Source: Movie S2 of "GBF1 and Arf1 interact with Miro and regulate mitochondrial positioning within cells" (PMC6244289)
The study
The authors ask whether GBF1, an activator of the small G protein Arf1, has a role in how mitochondria are positioned in cultured human cells. They use drugs such as golgicide A (GCA, a GBF1 inhibitor), mutants and gene silencing, and image the mitochondria.

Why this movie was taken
It is the vehicle control for live tracking of mitochondria; a companion movie shows GCA treatment. Human RPE1 cells (retinal pigment epithelial line) were loaded with MitoTracker Orange for 30 min, then DMSO alone was added at time 0. Spinning disk images were recorded every 30 s for 30 min at 10 pixels per µm; the file has 58 frames, so its exact span, and whether it keeps the original pixel size, are unsure. Each time point is an average projection of 3 confocal slices, drift-corrected, background-subtracted and thresholded in ImageJ. White or grey is segmented mitochondrial signal; black is everything else. Single panel, no printed clock or scale bar. Nothing but mitochondria is labelled.

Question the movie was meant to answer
How do pieces of the mitochondrial network move over about half an hour in a control cell, in which directions, and does the network's overall distribution change?

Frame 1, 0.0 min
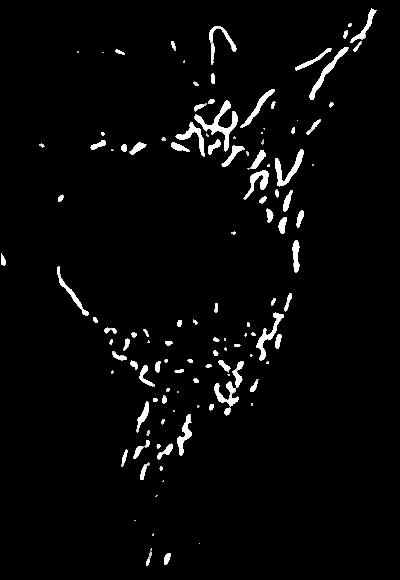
A spread RPE1 cell keeps its mitochondria as a dynamic population of tubules and short rods, here caught at the moment DMSO is added. In mammalian cells generally, kinesin-1, coupled through Miro and TRAK adaptors, carries mitochondria outward along microtubules, while dynein brings them back toward the centrosome. Anchoring, fission and fusion set how far each piece travels, so a steady distribution can hide constant two-way traffic. GBF1 activates Arf1, best known for COPI coat recruitment at the Golgi. The study asks whether it also influences this positioning, and this untreated-equivalent cell gives the baseline.

The mitochondria surround a large empty area, probably mainly the nucleus, though it is unlabelled. They gather on two opposite sides: a compact, branched cluster on one, and a looser field of rods and dots on the other. Long tubules run out into a narrow extension beyond the first cluster, and sparse pieces reach far beyond the second, aligned lengthwise as expected if they lie along microtubules. The network is therefore polarised but not collapsed around the nucleus. Many dots may be parts of longer tubules cut by thresholding or leaving the three imaged slices, so they do not by themselves show fragmentation. One frame cannot show direction of transport.

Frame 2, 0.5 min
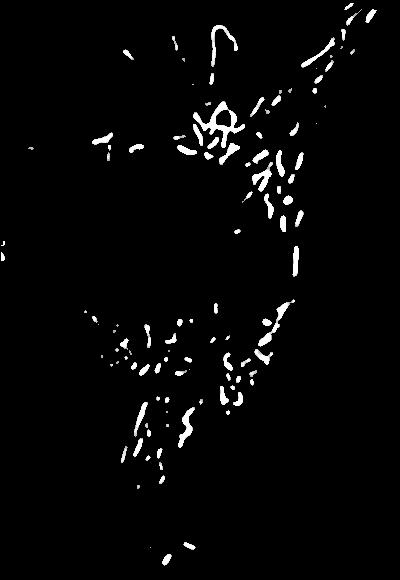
Within half a minute the mitochondria rearrange locally while the network as a whole stays put, which suggests that most are held in place, or move back and forth, with few making long runs. The hooked tubule outside the compact cluster, the wavy tubule on the opposite side and the straight rod flanking the empty area all keep recognisable shapes and nearly the same positions. Around them, small rods and dots are reshuffled too much to match one by one at 30 s sampling, so their directions cannot be read.

Long tubules in the narrow extension now appear as shorter rods, and a branched piece in the looser field appears as separate pieces. Fission could do this in seconds, but so could thin stretches dropping below threshold or leaving the imaged slices. The latter probably explains the long tubule beside the empty area, which vanishes almost entirely without an obvious displaced counterpart. Both mitochondrial groups remain, with no net inward or outward shift.

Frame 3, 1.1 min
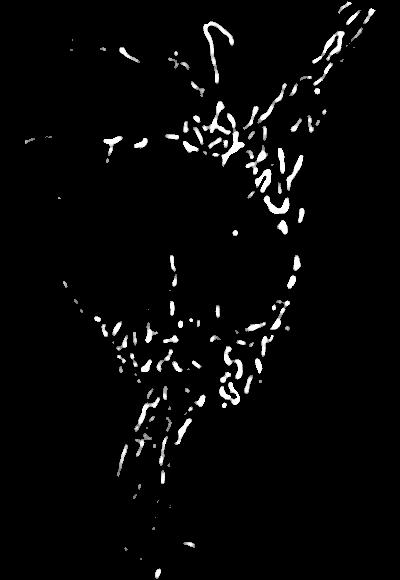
The mitochondria keep changing shape and shuffling locally, while most stay where they are. One distal rod is the best candidate for a long run so far: the outermost mitochondrion beyond the looser field lies farther from the presumed nucleus, while its neighbour has barely moved. If they are the same organelle, outward kinesin transport could explain it, though one step cannot prove directed travel.

The hooked tubule persists and is continuous again, whereas the wavy one is now a straighter rod plus separate pieces, and the rod flanking the empty area appears as two. Fission is possible there. In the compact cluster, the ring has opened into short rods while a U-shaped tubule appears nearby, possibly by fusion or bending. Thin pieces reappear across the cell together, including an aligned row entering the empty area, so much of this gain probably reflects focus or thresholding. The two-sided distribution remains, without net inward or outward shift.

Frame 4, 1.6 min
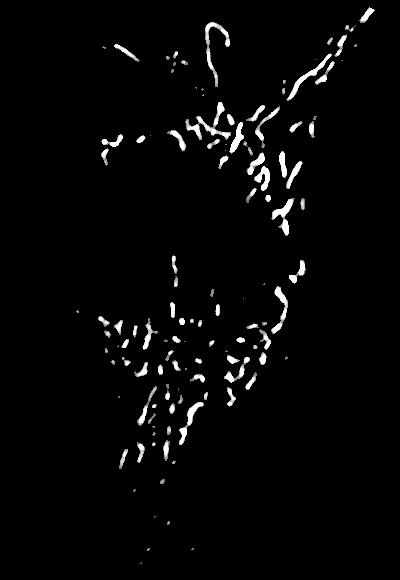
The mitochondria continue to bend, join and separate locally while staying near their sites. The row projecting into the empty area and its neighbouring dots barely move, as expected if they are tethered or paused. Beside the empty area, a long curved tubule now lies where a short branched piece was, and a rod beyond the looser field joins a nearby piece into one wavy tubule. Both could be fusion. Nearby, the coiled tubules have become short, bent pieces, which could be fission, although signal entering or leaving the imaged slices could mimic either. The U-shaped tubule has become a forked body near its former neighbour, and a long tubule reappears in the extension.

The proposed outward run cannot be confirmed: the outermost rod, already at the image edge, may have left the field, but its neighbour has shrunk to a faint dot almost in place, suggesting that signal loss contributes too. The two-sided distribution shows no clear net shift.

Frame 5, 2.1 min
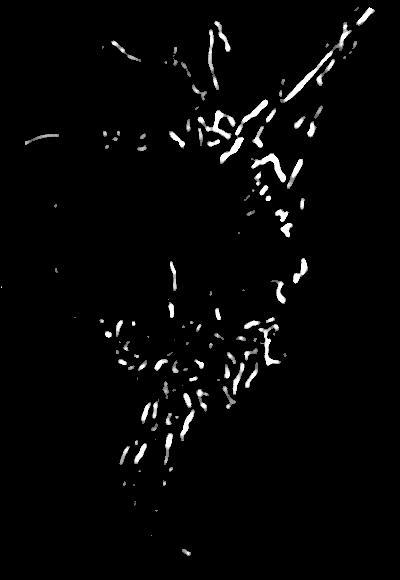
The mitochondria again remodel mostly in place, and the clearest candidate for joining is at the compact cluster's edge. There, one arm of a V-shaped pair of rods now continues into a neighbouring piece as a single bent tubule, while the other arm barely moves. This could be fusion or simple end-to-end contact, since matrix mixing is not reported. Close by, the coiled body gives way to small pieces and the forked body to two compact ones, so fission is possible.

The long tubule in the extension straightens without clear net travel, perhaps pulled taut along microtubules. The hooked tubule has a gap at its bend, but it has closed such a break before, so lasting fission is unproven. A thin tubule shows far to the side where short pieces lay at 1.1 min and nothing at 1.6 min, and the faint distal dot is brighter again near the same place; both fit changing focus or thresholding better than transport. The two-sided distribution persists.

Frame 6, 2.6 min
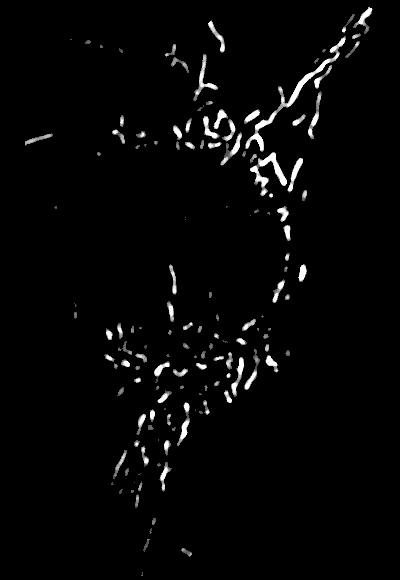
The extension's mitochondria now link back to the compact cluster. The long tubule that had straightened bends again, and a thinner stretch carries it to an arched piece inside the cluster, with a short side branch at the junction. End-to-end fusion could do this, but so could a thin bridge rising above threshold or two tubules crossing. Beside the V-shaped pair, which barely moves, separate dots now form a branched chain, with the same ambiguity.

The hooked tubule goes the other way. Its short outer arm stays put, while the long arm shifts sideways, ends farther inward and forks near the cluster. The wider gap makes fission more plausible, and dynein pulling could explain the inward shift, though loss of signal at the outer end would look similar. The bent tubule at the looser field's edge shrinks to a short rod.

The far-side tubule remains in place, so it is probably a resident mitochondrion rather than noise. Faint aligned pieces appear beyond the looser field, without traceable sources. The row entering the empty area is nearly still, and the overall distribution holds.

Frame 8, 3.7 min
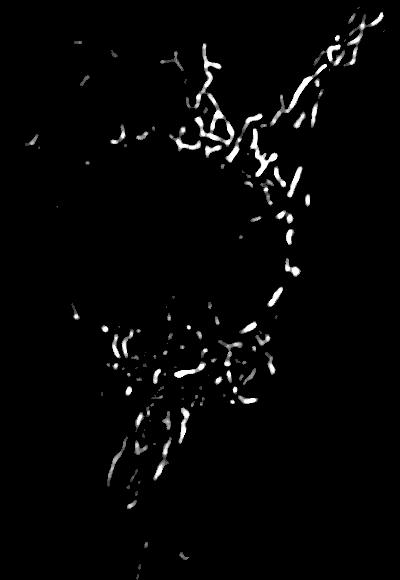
The former hooked tubule is drawn toward the compact cluster in steps, one of the clearest short directed movements so far. Its outer arm begins moving inward, then lines up with the long arm as one continuous tubule, while the fork advances and one branch reaches the ring of tubules in the cluster. Because the whole structure moves, signal loss at the outer end no longer explains its retreat; dynein pulling is plausible, though shortening or relaxation would look similar. The reunited arms also weaken the case for lasting fission, and contact with the ring need not be fusion.

Other joins come undone. The extension's bridge to the cluster opens, and the rod that had joined its neighbour in the V-shaped pair separates and shortens while the other arm stays put. Both fit transient contacts or brief fusions, with flickering thin bridges an alternative. Beside the empty area, an oval mitochondrion shifts against the flanking row and stays. These moves cancel out enough that the two-sided distribution holds.

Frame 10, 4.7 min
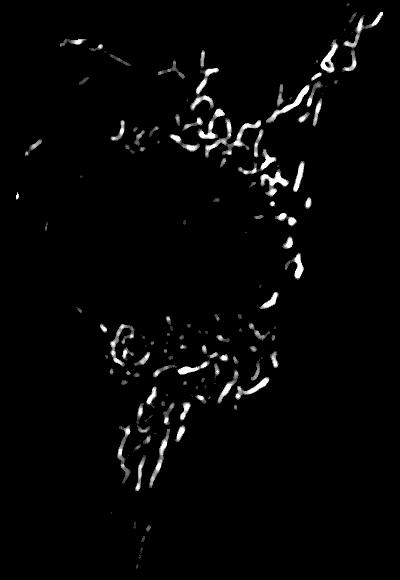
The former hooked tubule stops advancing and comes apart. It first straightens and joins the ring in the compact cluster, its outer tip shifting slightly inward. The tip then almost stalls as a gap opens near the base, leaving a small arch beside the ring. Fission under tension is plausible, though a thin neck falling below threshold would look similar, as its earlier reversible breaks did.

The extension's mitochondria trade partners. The side branch and inner stretch briefly form one rod apart from the long tubule. The long tubule then reaches inward in place of that stretch, leaving the branch behind. Its outer end also opens a gap and lies farther inward, so sliding toward the cluster fits as well as brief fusion.

The still arm of the former V-shaped pair barely moves, while the short arm's site now holds a branched body. On the far side, two dots that had held position appear as longer aligned pieces, suggesting residents entering focus rather than arrivals. The two-sided distribution holds.

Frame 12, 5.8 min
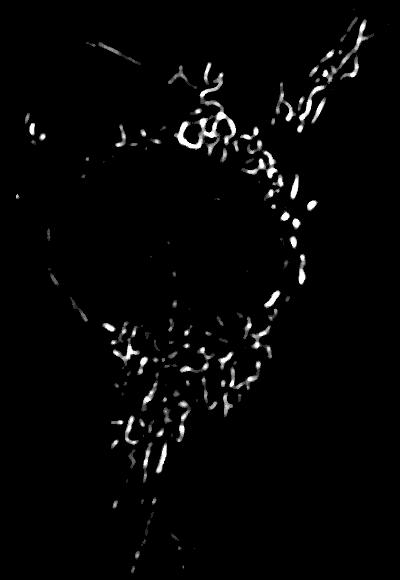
The former hooked tubule rejoins the compact cluster, so the gap I read as plausible fission under tension was reversible. Its arch first reconnects to the ring and to the segment outside it, while a new gap opens farther out. That gap then closes through the outer side branch, leaving the outermost rod on its own. This partner exchange fits brief fusion and fission, or simple contacts. Beside the ring, a bowed rod curls into a hook and then a closed loop in about a minute, probably by bending until its ends meet.

The extension again loses its link to the cluster: the long tubule's inner stretch disappears, and its side branch briefly bridges to a neighbour before separating. The looser field's longer tubules break into shorter pieces, and a far-side S-shaped tubule becomes dots; fission or thresholding could explain both. Aligned pieces line the empty area's far edge, probably residents coming into focus, while the flanking row barely moves. There is no clear net shift.

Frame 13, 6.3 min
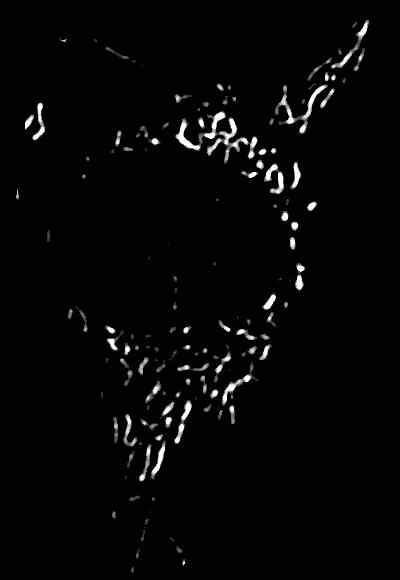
Mitochondrial contacts keep turning over while most organelles hold their places. The loop that had just curled shut in the compact cluster opens again into a bent rod, so its ends probably only touched or fused briefly. In the extension, the long tubule now bridges to the forked side branch at its inner end, the same pairing that formed and separated earlier. Repeated joining of these neighbours fits transient fusion or contact, with a flickering thin bridge still possible.

Beside the flanking row, a short rod shifts toward the compact cluster by about half its length and bends, while the row and the nearby oval mitochondrion barely move. That local step could be motor-driven, but one interval cannot identify the motor. Next to it, small branched pieces now form an arch and a hook.

The former hooked tubule fades to scattered dots together with its branched neighbour, which suggests both are leaving the imaged slices rather than fragmenting. The two-sided distribution persists.

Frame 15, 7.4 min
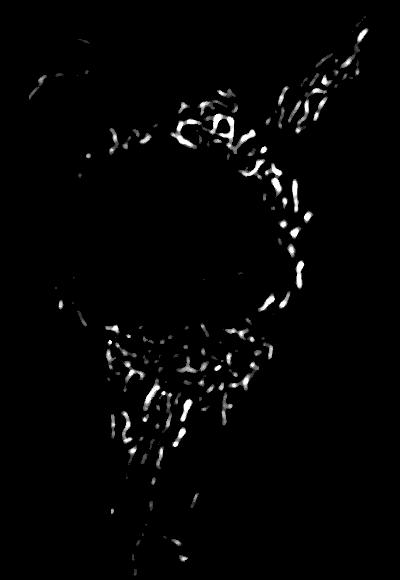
A short rod beside the flanking row reverses direction, a good example of two-way movement at one site. Having stepped toward the compact cluster, it slides back in two successive steps, totalling over half its length, and straightens. The nearby oval and the row's upper dots shift the same way in the later half-minute, while the row's lower pair stays and joins. This is therefore local movement, not drift of the whole cell. A shared microtubule track carrying opposing motors is plausible, as is motion of the surrounding cytoplasm.

In the extension, the outermost rod slips inward by about 0.7 µm, if the original scale was kept, and a rod behind it moves the same way. Dynein transport or a shift of the extension itself could carry both. The bridge to the side branch separates once more.

In the compact cluster, the loop closes again then partly reopens, while the adjacent arch closes into a ring, probably by brief contacts or fusion. In the looser field, a long rod becomes two aligned pieces that remain apart, making fission plausible. The outermost long rods there shrink to faint pieces, and the row in the empty area vanishes, probably from signal leaving the slices. The two-sided distribution holds.

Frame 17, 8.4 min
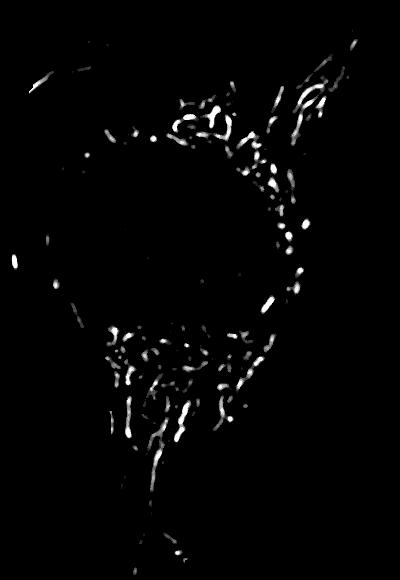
The extension's mitochondria keep drawing inward together while opposing movements continue elsewhere. The outermost rod stays bright and moves another 1.4 µm or so toward the cell body, with neighbouring rods following, so fading does not explain it. A sliding microtubule bundle or a retracting extension would move them collectively; dynein acting on each is the alternative. The compact cluster does not follow, so this is not whole-cell drift.

The rod beside the flanking row reverses again, moving toward the compact cluster in two steps totalling about a quarter to a third of its length, while the oval moves the opposite way. This divergence weakens my idea that shared cytoplasmic motion carried them, and favours independent motor pulling. The row's lower pair, which had joined, separates again.

In the compact cluster, the newly closed ring opens at its top and then separates into a branched piece and a hook that continues into a lower strand. In the looser field, the two halves of the long rod reconnect, so the fission I called plausible was not lasting, if it occurred at all. Farther out, a rod's outer end advances twice; kinesin-driven extension is possible, but it could also have joined faint pieces already aligned ahead of it.

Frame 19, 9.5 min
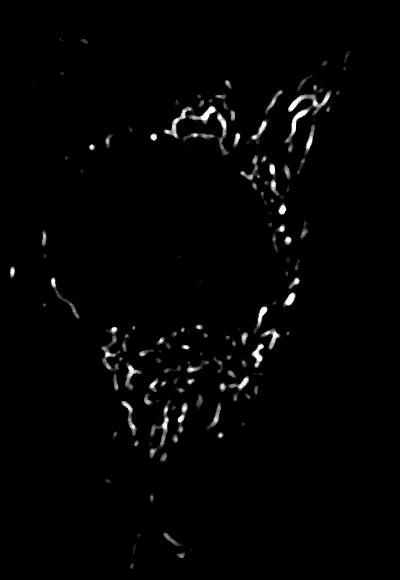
The extension's outer end continues its withdrawal while mitochondria elsewhere run in opposing directions. The outermost rod moves inward by a further 1.6 µm or so as it fades, about 3.7 µm in total since 6.3 min. A steady pace of about 1 µm per minute suits retraction of the extension or sliding of its microtubules, though dynein could contribute. A thin stretch abruptly reaches inward there too, perhaps by joining a faint neighbour.

In the flanking row, the lower pair slides toward the looser field in two steps, and the thick rod below follows mainly in the second; the upper dots move less. Meanwhile, a bright dot on the other flank advances toward the compact cluster while a neighbouring dot stays put. Microtubule motors could explain these separate movements, though coordinated motion along the row could include cytoplasmic flow.

In the compact cluster, the branched piece and hook rejoin into most of a ring, so their separation was reversible. The looser field's long outer tubule vanishes within half a minute, which weakens my suggestion of kinesin-driven extension there and favours changing focus or threshold. The recently rejoined long rod separates again.

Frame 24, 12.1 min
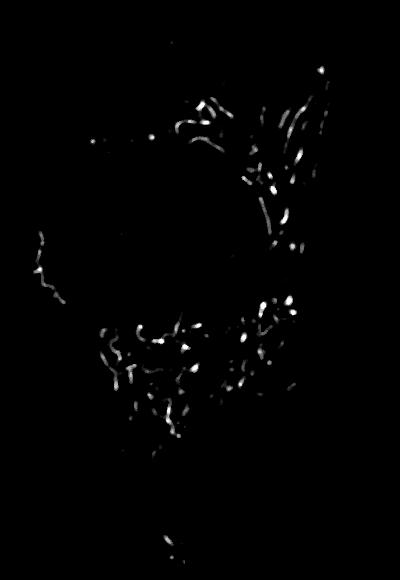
On the far side, a separate mitochondrion appears to move in and attach to two residents, which otherwise meet without uniting for long. The upper rod and lower tubule line up almost end to end by 10.5 min, but a gap reopens at 11.1 min and the lower tubule curls. A bright piece that had lain farther from the presumed nucleus dims at 10.5 min, then shows about 1.8 µm nearer at 11.1 min, meets the upper rod's end at 11.6 min and bridges both residents into one zigzag strand at 12.1 min. Inward transport followed by fusion or contact is plausible, though the brief dimming leaves its identity less than certain. The ring in the compact cluster does the opposite: it closes fully, then loosens and separates into an upper hook and a lower arch.

Beside the flanking row, faint pieces build into a thin, straight tubule along the presumed nuclear edge, either joining or entering focus. A neighbouring rod shifts toward the looser field, then nearly stalls. The dot that had advanced toward the compact cluster also stops, then edges back, fitting runs broken by pauses.

The looser field thins and its outer edge seems to retreat, but mitochondria fade across the whole cell while a distal rod holds position, so bleaching or focus loss could mimic an inward shift.

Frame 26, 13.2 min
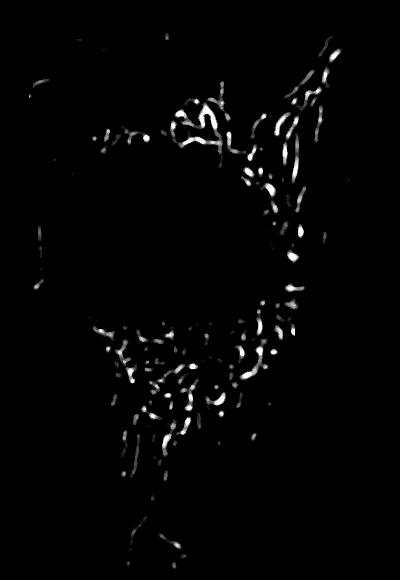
Two neighbouring mitochondria converge across the gap between the flanking row and the looser field. The round one at the row's end moves steadily toward the looser field while the bright one at that field's edge moves the opposite way, closing about two-fifths of their separation in a minute. Opposing motor runs along shared microtubules are plausible; whole-cell drift cannot produce convergence.

Mitochondria thin further, then abruptly reappear throughout the cell within the last half-minute, with total signal rising about 2.6-fold. This almost certainly reflects recovered focus, since biogenesis or transport could not restock every region together. Signal regains only about half its starting level, so bleaching or dye loss may contribute to the slower decline. The looser field regains its distal tubules, so its earlier retreat was apparent. The extension refills only partway: its outer end remains about 5 µm inward of where it stayed for the first five minutes, so that withdrawal was real. The compact cluster now appears as a connected, looping network, so some of its earlier "separations" were probably unseen links.

The straight tubule along the presumed nuclear edge vanishes as others brighten, suggesting a different depth. The far-side strand comes apart: a small piece lies beside the bend at 12.6 min, and the lower tail is gone at 13.2 min. The two-sided distribution persists.

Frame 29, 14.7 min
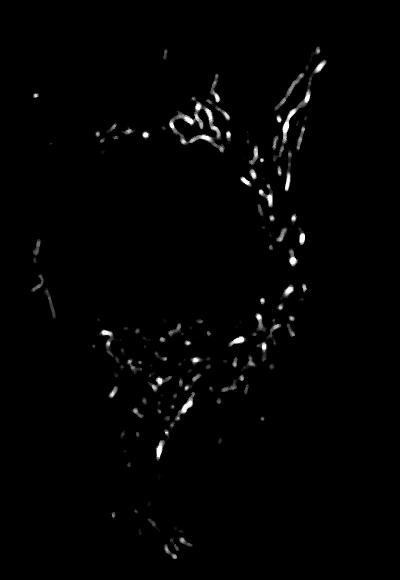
The mitochondria in the narrow extension shift together again, probably because the extension itself swings and resumes its inward withdrawal. The thick rod at its outer end stays still until 13.7 min, then moves about 2 µm toward the compact cluster's side and the cell body within a minute, and its neighbours follow mostly sideways. The bright dot on the cluster's other flank barely moves, so this is not whole-cell drift. Bending or sliding of a shared microtubule bundle fits better than separate motor runs, though dynein could add inward pull. Within the bundle, several short pieces line up and link into one long tubule, by fusion or end-to-end contact.

The two converging mitochondria close further by 13.7 min but do not meet: their gap then reopens and narrows slightly, so back-and-forth movement describes them better than directed runs.

The cluster's loops break into bead-like pieces and largely reconnect within half a minute, too reversibly to show lasting fission. The far-side tail returns, meets the middle piece at 14.2 min, then appears separate again. Both main groups keep their places.

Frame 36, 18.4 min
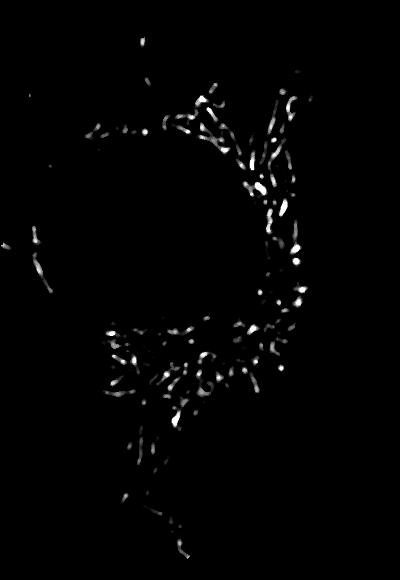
The extension's mitochondria continue drawing in toward the cell body, by roughly another 4 to 5 µm. Their outer end steps inward by 15.3 min, moves inward and toward the compact cluster by 16.8 min, then slows and stops by 17.9 min. When signal recovers throughout the cell at 18.4 min, only faint pieces lie beyond the new end, while short rods crowd the extension's base. Compared with the sharply focused view at 13.2 min, the end lies much farther inward, so fading does not explain it. The bright dot on the cluster's other flank and the looser field's distal tip barely move, so whole-cell drift is unlikely. Retraction of the extension with its microtubules probably carries them, although dynein may contribute; the cell edge is unlabelled. This DMSO cell can therefore redistribute mitochondria locally without GBF1 inhibition.

The compact cluster fades to arcs, then returns as a branched network reaching toward the extension, mostly by refocusing. On the far side, the middle piece becomes continuous with the lower tubule at about 16 min and stays so through 18.4 min, the most lasting join there so far, with a gap below the upper rod. Fusion is plausible, though matrix mixing is unmeasured.

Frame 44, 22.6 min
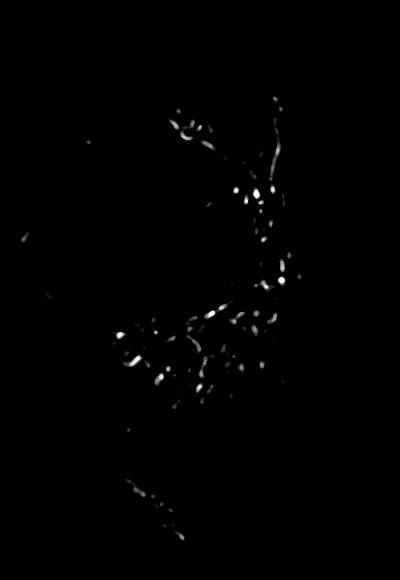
The mitochondrial network now seems to tighten modestly toward the presumed nucleus from several sides. The looser field's distal tip moves inward mostly between 18.9 and 20.0 min, then creeps. The compact cluster's outer body moves the opposite way, and the flanking row's bright mitochondria shift toward the empty area. These opposing paths rule out whole-cell drift. Contraction or retraction of the cell, carrying the microtubules inward, could explain it, perhaps with dynein pulling; the cell edge is unseen. Even without GBF1 inhibition, then, the distribution is not strictly fixed. Signal falls throughout this interval, to under two-fifths of its 18.4-min level, which probably reflects focus loss and exaggerates the compaction, so missing outer pieces are not evidence of transport.

In the compact cluster, rods along the presumed nuclear edge align into one thick tubule by 20.0 min, its outer end curls into a hook, and the strand is broken into arcs by 22.6 min. In the extension, pieces form one tubule bending toward the cluster by 21.1 min, then lose that basal bend. Fusion and fission could do both, though the breaks coincide with fading.

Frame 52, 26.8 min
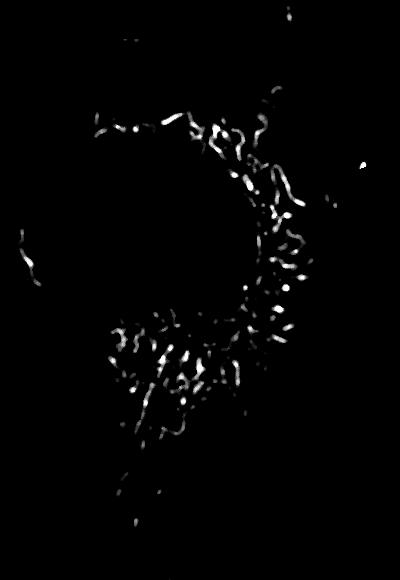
The control cell still holds a broad crescent of mitochondria against one side of the presumed nucleus, but the record breaks before this view. Between 23.2 and 23.7 min almost the whole pattern changes at once, more than over any five minutes earlier, and the looser field's distal strand vanishes. That is too abrupt for transport and probably reflects a new focal depth, perhaps with missing time, so most single mitochondria cannot be followed across it. Outer pieces also appear, so my reading of cell-wide tightening at 22.6 min is now doubtful.

Within the new view, traffic runs both ways. The outermost mitochondrion beyond the looser field moves inward about 2 µm, mainly after 25.3 min, while one beyond the extension's end creeps outward by just over 1 µm. The main groups hold their places, so opposing runs by dynein and kinesin are plausible. Another mitochondrion appears far outside the crescent, beside the extension's base, at 25.8 min, steps outward by nearly 1 µm and then pauses.

Beside the extension's base, two parallel rods join at one end into a hairpin by 26.3 min and remain joined, a fusion candidate. A rod at the nuclear edge joins an inner tail, then loses it. The far-side tubule lengthens nearly in place, probably entering focus.

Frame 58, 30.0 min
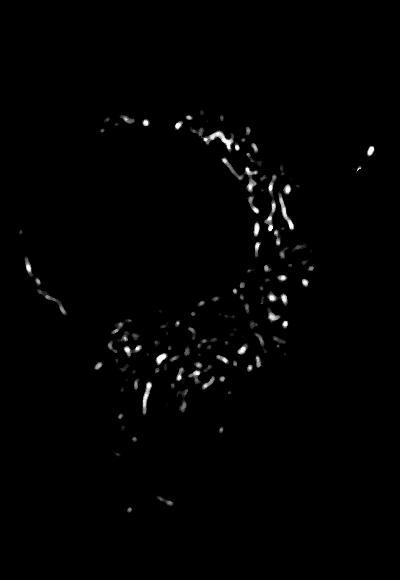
The control cell ends with mitochondria still moving both ways and no collapse onto the presumed nucleus. The mitochondrion far outside the crescent, beside the extension's base, stretches outward at 28.4 min and by 28.9 min is two pieces: the larger lies about 2 µm outward, the smaller at the original site. The larger then slips back slightly, but they remain apart, and together they keep almost the signal of the single stretched body. Fission under pull, perhaps by kinesin, is therefore a strong candidate. Beyond the looser field, the outermost piece instead moves inward, mainly in the first minute, then stalls.

The far-side tubule separates into an upper rod and a lower tubule by 28.4 min, and both slide around the presumed nucleus toward the looser field. Motor transport along microtubules is plausible. The hairpin briefly closes into a loop, then parts into two rods from 28.9 min, so its union was probably transient.

The crescent persists, though late thinning may reflect focus. In this one DMSO cell, bidirectional movement and marked local withdrawal of the extension leave mitochondria widely spread around one side of the presumed nucleus.

